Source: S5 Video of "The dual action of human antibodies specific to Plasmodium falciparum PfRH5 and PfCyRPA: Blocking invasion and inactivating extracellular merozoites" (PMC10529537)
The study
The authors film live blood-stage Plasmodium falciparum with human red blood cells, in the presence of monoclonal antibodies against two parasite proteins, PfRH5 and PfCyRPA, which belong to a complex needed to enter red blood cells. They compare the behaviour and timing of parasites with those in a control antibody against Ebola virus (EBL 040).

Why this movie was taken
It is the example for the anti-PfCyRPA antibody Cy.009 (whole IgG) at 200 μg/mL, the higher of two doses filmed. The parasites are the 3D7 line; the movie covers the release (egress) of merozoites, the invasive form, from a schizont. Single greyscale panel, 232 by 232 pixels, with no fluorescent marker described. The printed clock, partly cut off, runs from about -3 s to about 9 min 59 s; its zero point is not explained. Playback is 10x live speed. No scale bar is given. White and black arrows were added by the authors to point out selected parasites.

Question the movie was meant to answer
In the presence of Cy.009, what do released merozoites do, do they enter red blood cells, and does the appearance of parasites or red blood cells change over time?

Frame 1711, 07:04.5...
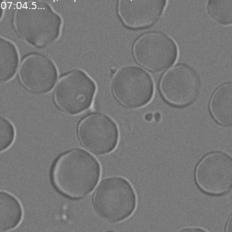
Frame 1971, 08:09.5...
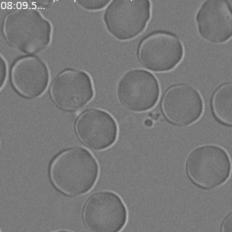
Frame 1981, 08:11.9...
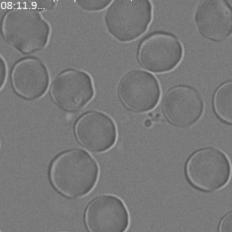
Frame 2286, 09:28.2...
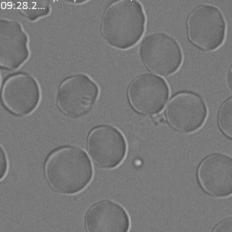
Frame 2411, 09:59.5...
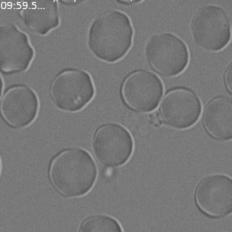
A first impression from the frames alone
A merozoite that never entered a red cell becomes a beaded, branching pseudo-ring. Seen: one member of the pair goes from round to teardrop (about 424 s), bent rod, two lobes (about 455 s), then beads with thin links (about 488 s) and a shifting web that lasts to the end. It stays outside both red cells and dents neither. Its partner stays round beside it in the same focal plane until about 540 s, so defocus does not explain the difference. Other work: merozoites become amoeboid soon after entry, using factors they already carry. Inference: the programme that remodels a merozoite into a ring can start without a host cell or vacuole, perhaps on a timer set at egress or when entry is stalled or triggered by antibody. The authors report similar forms in companion films. Fragmentation of a dying merozoite is the main rival.

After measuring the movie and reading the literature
Uninvaded malaria parasite reshapes outside red cells
One malaria parasite that stayed outside red blood cells changed from a round body into a beaded, branching shape, which matches the "pseudo-ring" change the authors themselves describe, count and mark with an arrow on this very cell.

What cannot be tested comes first: this film has one unlabelled channel, so it cannot show that the parasite is alive, that its beads share a membrane, that it is a true ring, or that the antibody caused the change.

What is seen holds up. Below the two right-hand red cells, one of two touching merozoites changes shape. Its median aspect ratio rises from 1.27 to 1.64, 2.05 and 2.60 by frames 1851-1966 and its solidity falls from 0.93 to 0.80, while its partner stays at 1.23-1.29 and 0.95. It passes from teardrop to bent rod, two lobes, two beads with a faint arm, and a small web that persists to the end. No third body is seen to join at the bead transition, and the web remains after the partner leaves at about 543-549 s.

Similar irregular or branched free parasites are seen by eye in both ring-inducing movies opened, R5.004 and lower-dose Cy.009; the mask could not count them. In three comparison movies, 18 of 18 fully tracked free merozoites stay compact: 11 in control, 5 in Cy.003, 2 in Cy.007. Some measurements cut the other way. The two Cy.007 merozoites have aspect ratios of 1.54 and 1.64, like the early phase of the changing cell, so mild elongation means little. The mask reads the beads as separate. The change to a web takes 1-2 minutes, quicker than most timings plotted for this dose.

The best explanation for this one cell is extracellular pseudo-ring formation, about 88% likely. Fragmentation is the main rival; the authors' GFP and nuclear images argue against it, but with R5.004 rather than Cy.009. That no host cell is needed agrees with the paper. A simple timer from egress is not favoured, although 18 cells cannot exclude the 2.82% seen in control. Mechanism is untested, including by the authors.

This is not new. Pseudo-ring formation is a headline result of the source paper: described in this movie's legend, plotted and drawn in Fig 4, timed in S4 Fig. The authors' arrow touches this very cell at frames 2081-2086. Figs 1-3 and S2 Fig deal with invasion and normal ring timing. The nearest other paper opened, on amoeboid change after invasion, concerns parasites inside red cells. What is left, one sister changing and the other not, is expected when 56-71% convert.

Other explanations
1) Fragmentation or lysis of a dying merozoite, about 9%. For: separate beads in the mask, quick transition, no viability marker. Against: outline elongates and grows before beading; beads stay together for about 110 s; similar forms keep GFP (S3 Fig, R5.004 only). 2) Third parasite or debris joining, about 1%. Against: no arrival seen; web persists after partner leaves. 3) Defocus or halo from nearby red cells, about 2%. Against: in-plane partner stays at AR 1.23-1.29. For: halos do blur individual beads late on. 4) Timer from egress regardless of antibody (a rival cause, not a rival description). Against: 18 of 18 tracked comparison merozoites stay compact to about 10 min. For: the paper gives 2.82% conversion in control IgG, so a rare spontaneous change exists; 18 cells cannot exclude that rate.

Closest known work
PMC10529537 (source, opened): same event, same movie, same cell arrowed; nothing is left as new. PMC12116788 (EMBO Rep 2025, passages opened): merozoite becomes amoeboid within minutes using factors already carried, needing PV6; same kind of shape change, but inside a red cell; no extracellular form in the passages read. PMC4344246 (2015, passages opened): films of blocked invasion; no extracellular rings in the passages returned. PMC6602525 (2019, searched for four terms only, no match); the source authors say they saw pseudo-rings on re-examining its films.

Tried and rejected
Third particle joining (none seen); web being the partner (partner leaves, web stays); defocus (in-plane partner); repeated frames (none). Aspect ratio alone as a classifier: rejected, since S10 merozoites reach 1.54-1.64 while staying compact. Automated tracking of the target stops at frame 1966 when it breaks into small spots. Per-cell counting in S2 and S4 by the same mask failed: in S2 it returned fragments and red-cell edges, and in S4 only two objects, so those two movies are judged by eye. Edge, pigment and intracellular objects were excluded from the S1, S7 and S10 counts.

